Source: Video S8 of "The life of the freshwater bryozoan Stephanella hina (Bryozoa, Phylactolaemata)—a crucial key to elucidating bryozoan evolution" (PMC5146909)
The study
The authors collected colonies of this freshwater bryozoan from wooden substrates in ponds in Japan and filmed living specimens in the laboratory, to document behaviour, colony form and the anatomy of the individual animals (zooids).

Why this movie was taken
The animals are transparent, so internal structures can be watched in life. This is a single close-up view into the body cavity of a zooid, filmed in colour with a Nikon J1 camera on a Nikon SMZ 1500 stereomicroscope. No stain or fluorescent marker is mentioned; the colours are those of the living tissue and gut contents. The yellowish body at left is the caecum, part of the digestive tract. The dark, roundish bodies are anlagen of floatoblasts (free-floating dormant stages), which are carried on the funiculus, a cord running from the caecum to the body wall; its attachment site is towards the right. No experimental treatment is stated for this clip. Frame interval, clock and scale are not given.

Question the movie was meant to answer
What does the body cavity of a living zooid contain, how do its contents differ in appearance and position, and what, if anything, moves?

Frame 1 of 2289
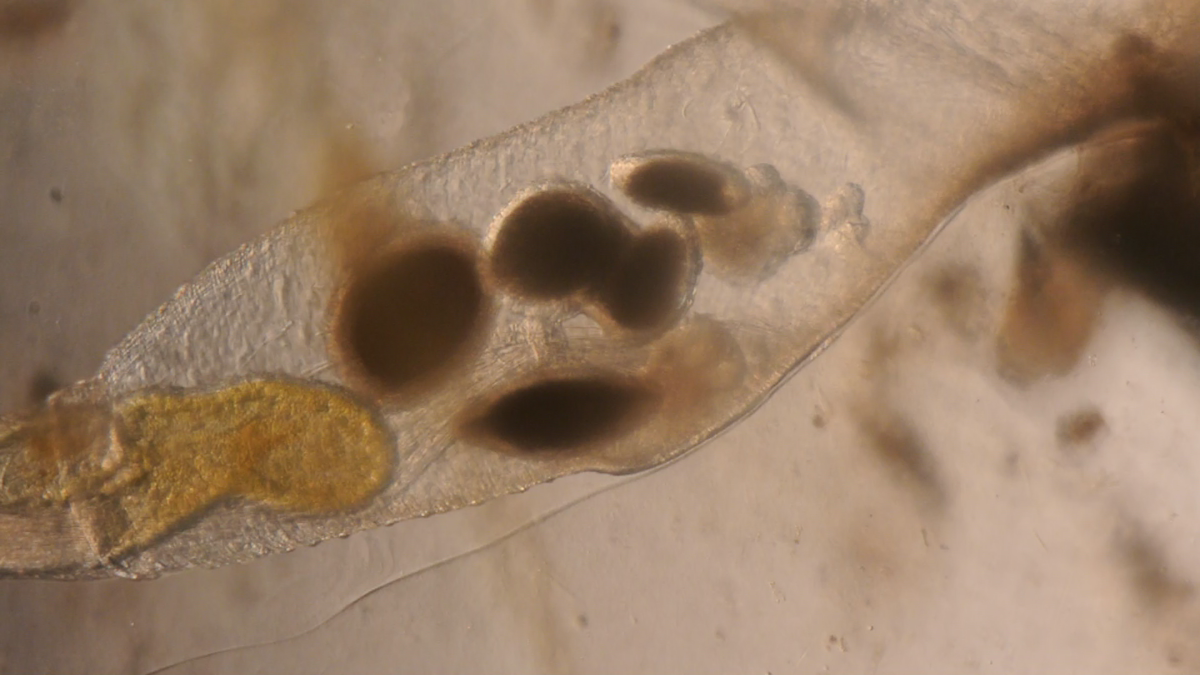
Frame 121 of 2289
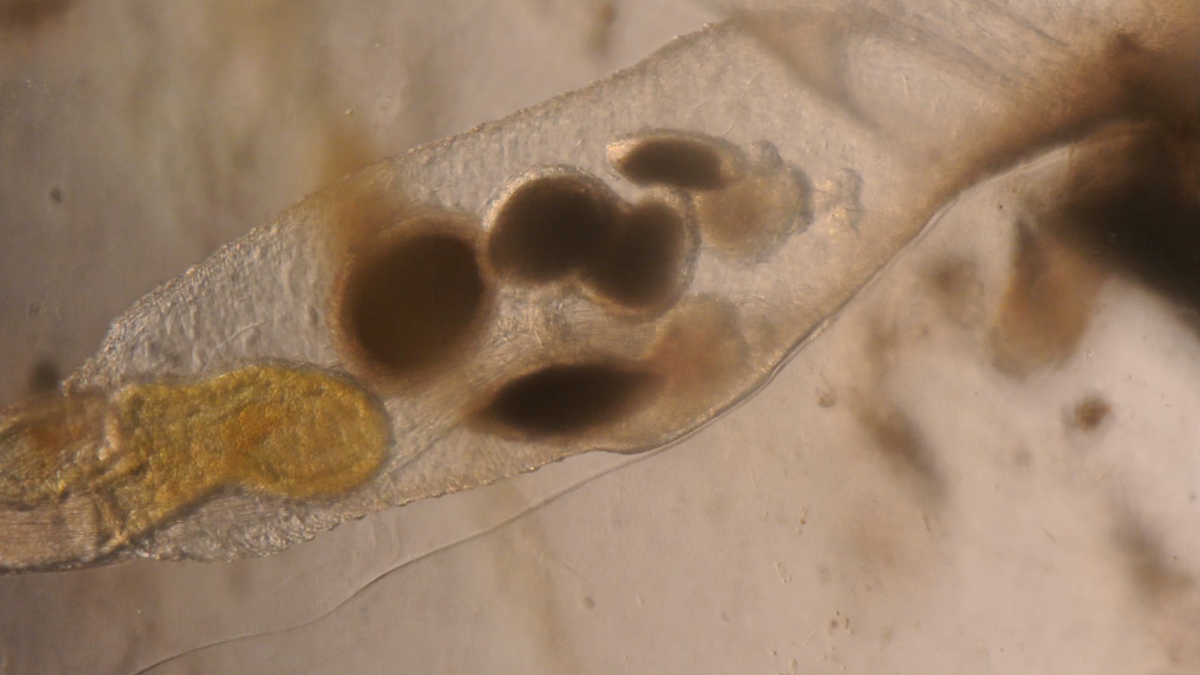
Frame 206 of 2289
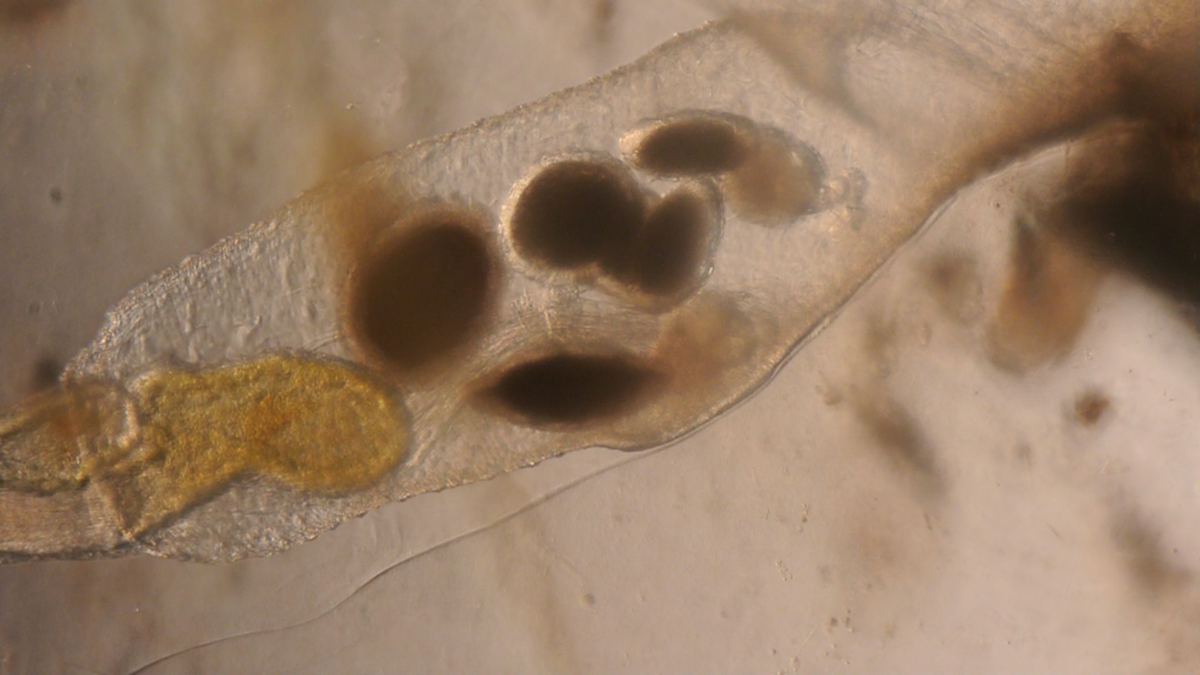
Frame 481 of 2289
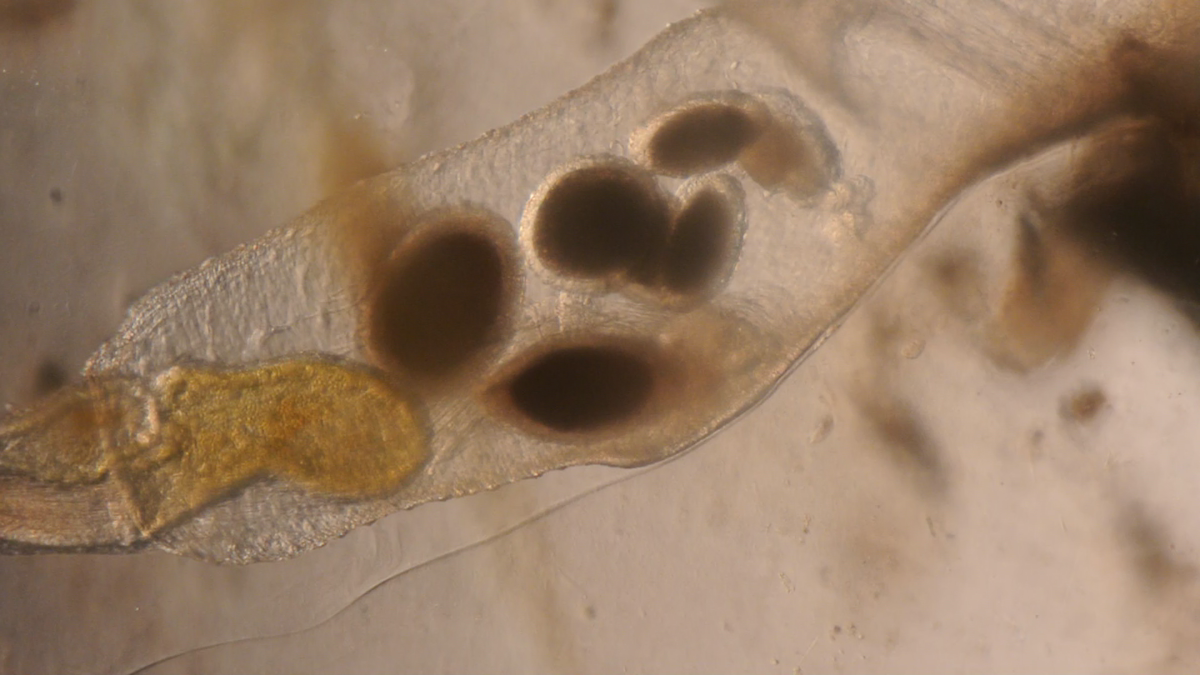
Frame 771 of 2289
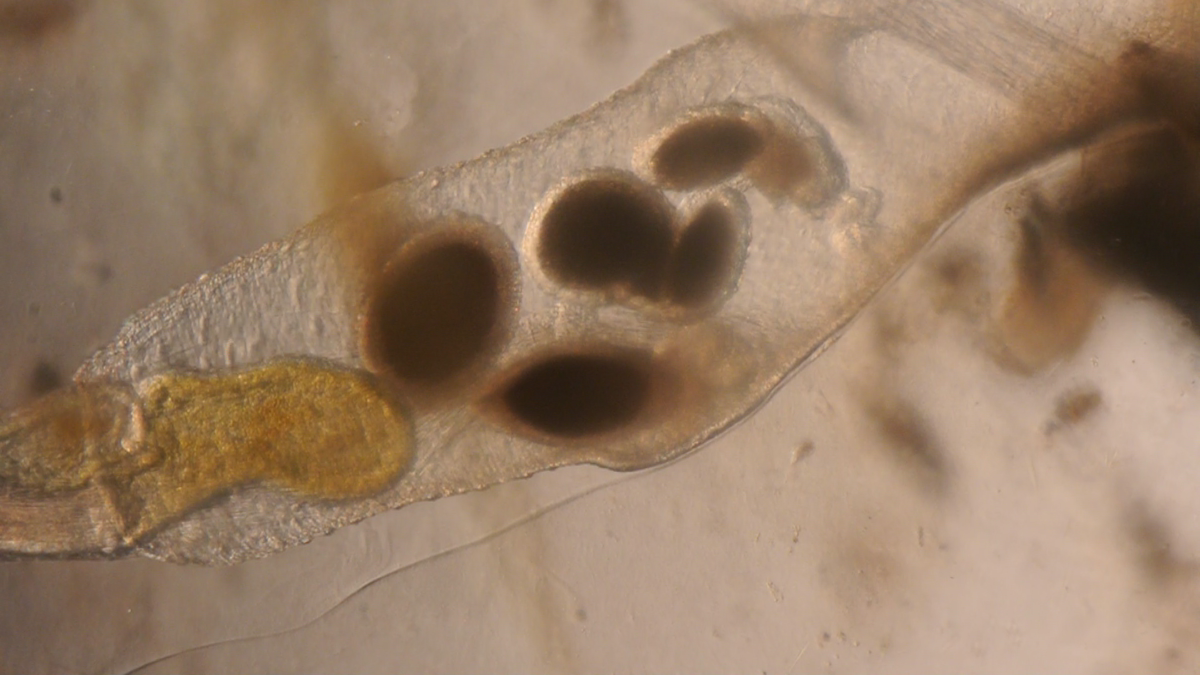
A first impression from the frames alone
The brood shifts toward the funicular attachment while the gut returns to its starting place. The frames show the caecum tip ending near its starting position. The notched pair ends well over half a large-anlage width closer to the attachment. The lower anlage and upper spindle gain somewhat less, and the large anlage least. Outside debris drifts slightly the same way, so part of each gain belongs to the preparation, but drift cannot explain the unequal gains. The largest step is the pull after about frame 1377, and it is not fully lost when the gut slackens again. Inference: repeated shortening and slackening acts as a ratchet on loosely tethered bodies. Slack may be stored in loops of the funiculus, or the coelomic space may be reshaped. Moving dormant stages without funicular muscle would be a simple way to handle a brood. One short clip cannot show whether the shift continues or reverses.

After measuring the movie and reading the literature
Dormant buds creep baseward as gut moves
Inside one filmed freshwater bryozoan, a pair of developing dormant buds ended nearer the animal's base after each of four complete to-and-fro gut strokes, while the gut itself ended close to where it began.

Not tested, and so first: the cord that carries the buds was not traced, the tentacle crown is out of view, rolling in depth cannot be subtracted, and no other movie opened shows the same situation (0 of 5). What follows is one animal in one clip without a clock.

Stephanella carries its dormant buds on a cord between the blind end of the gut and the base of the animal. The first reader saw the buds end nearer the base although the gut does not. That is correct. After removing drift, the gut tip ends 4-9 px outward of its start, the large anlage beside it gains 8-13 px, the lower anlage 67-72, the spindle 76-81 and the notched pair 83-88. The order holds in 7 of 7 reference frames. Cruder gut tracks put its net shift up to about 30 px away, still well short of the pair's gain.

The gain comes in steps. There are five baseward strokes, four with a completed return. Net gain is baseward in 4 of 4 cycles for the pair (23, 10, 14, 20 px) and the spindle (17, 12, 10, 19), in 3 of 4 for the lower anlage, and inconsistent for the large one. In total the gut moves 127 px baseward and 131 outward; the pair 142 and 73. Against a clean ratchet, the spindle in cycle 3 returned as far as the gut did, and the lower anlage gained nothing in cycle 2. The reader's largest step was also wrong: the first stroke is larger than the one after frame 1377.

A slack cord is the simplest cause. Histology of this species found funicular loops in retracted animals and no funicular muscle (PMC7654017), though a later review claims muscle in all relatives. But the pair moves more than the gut on baseward strokes (1.12), which a tether alone does not give. The trunk also narrows by 68 px near the large anlage, steadily and in both stroke directions; it could squeeze the brood baseward or hinder its return. Pair velocity follows the gut (r = 0.97) more than the narrowing (0.37), so narrowing looks like a helper, but it is not excluded. The lower anlage turns face-on in the same strokes, so projection may alter the amounts.

The source paper names the buds and their age order but no movement of the brood; Fig. 7 shows a gut beside one floatoblast at different stages of retraction. Five searches found no stepwise shift in print. The asymmetry is measured; slack, muscle-free transport and any use to the animal remain inference, and resettling after handling would look the same.

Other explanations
1. Coelom reshaped by the body wall. For: the gap between an upper and a lower wall patch, near the large anlage, shrinks by 68 px over the clip (visible), which would squeeze bodies baseward and hinder return. Timing does not exclude it: about 42 px falls in outward strokes and 27 px in baseward ones, at about the same rate per frame (0.03 px), so narrowing is steady rather than tied to a stroke. Against as sole cause: pair velocity follows the caecum (r = 0.97) more than the narrowing rate (r = 0.37); 54 of 68 px precede frame 1377, while the pair gains about half of its total later. About 0.27 as main cause.
2. Projection: rolling in depth makes a turn look like a shift. For: the lower anlage and basal cluster turn in the same strokes; dark substrate at right changes shape. Against: three separate bodies shift 67-83 px along the trunk axis and wall patches do not. About 0.15 as main cause, and likely affects the amounts.
3. Drift or settling: real, about 30-35 px along the axis, shared by all; cannot give unequal gains. Below 0.03.
4. Active funicular shortening: no muscle detected in this species, but a 2026 review states longitudinal funicular muscle in all phylactolaemates. About 0.05.
5. A disturbed brood resettling after handling is not a separate mechanism but would look the same and then stop; not excluded.

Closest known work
Nearest: PMC7654017 (passages opened), S. hina histology. Same: funiculus loops in retracted polypides, a thin wrapping round each anlage, no funicular muscle detected. Left as new: the movement itself, with net baseward gain per gut stroke.
PMC5688826 (passages opened): longitudinal funicular muscle in other phylactolaemates; no brood movement in the passages read.
PMC13171971 (passages opened): polypide protruded by body-wall pressure; states funicular muscle in all phylactolaemates, in conflict with PMC7654017; no brood movement in the passages read.
PMC5146909 (source, passages opened): described above.
PMC10952699 and PMC7317743 were search hits and not opened.
Five searches returned no report of anlagen shifting stepwise with polypide strokes; older monographs are outside this collection.

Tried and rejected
Colour segmentation of the caecum merged with anlagen behind it and the 1D rim path jumped to an anlage edge; replaced by 2D patch tracking. The 1D texture track gave a net caecum shift of -28 px and the direct frame-1 template had weak late matches of 0.4-0.6; neither was used, and both are reported as disagreements. The 2D tracks were renewed a few times (caecum tip 3, body 5, wall patches 2), so slow tracking error is possible. Notch and fluff tracks jumped late and were dropped. Trunk narrowing as sole driver was tested against stroke timing and velocity: weaker than the caecum, but not excluded. Frame requests beyond the range kept for other movies returned the last available frame again.

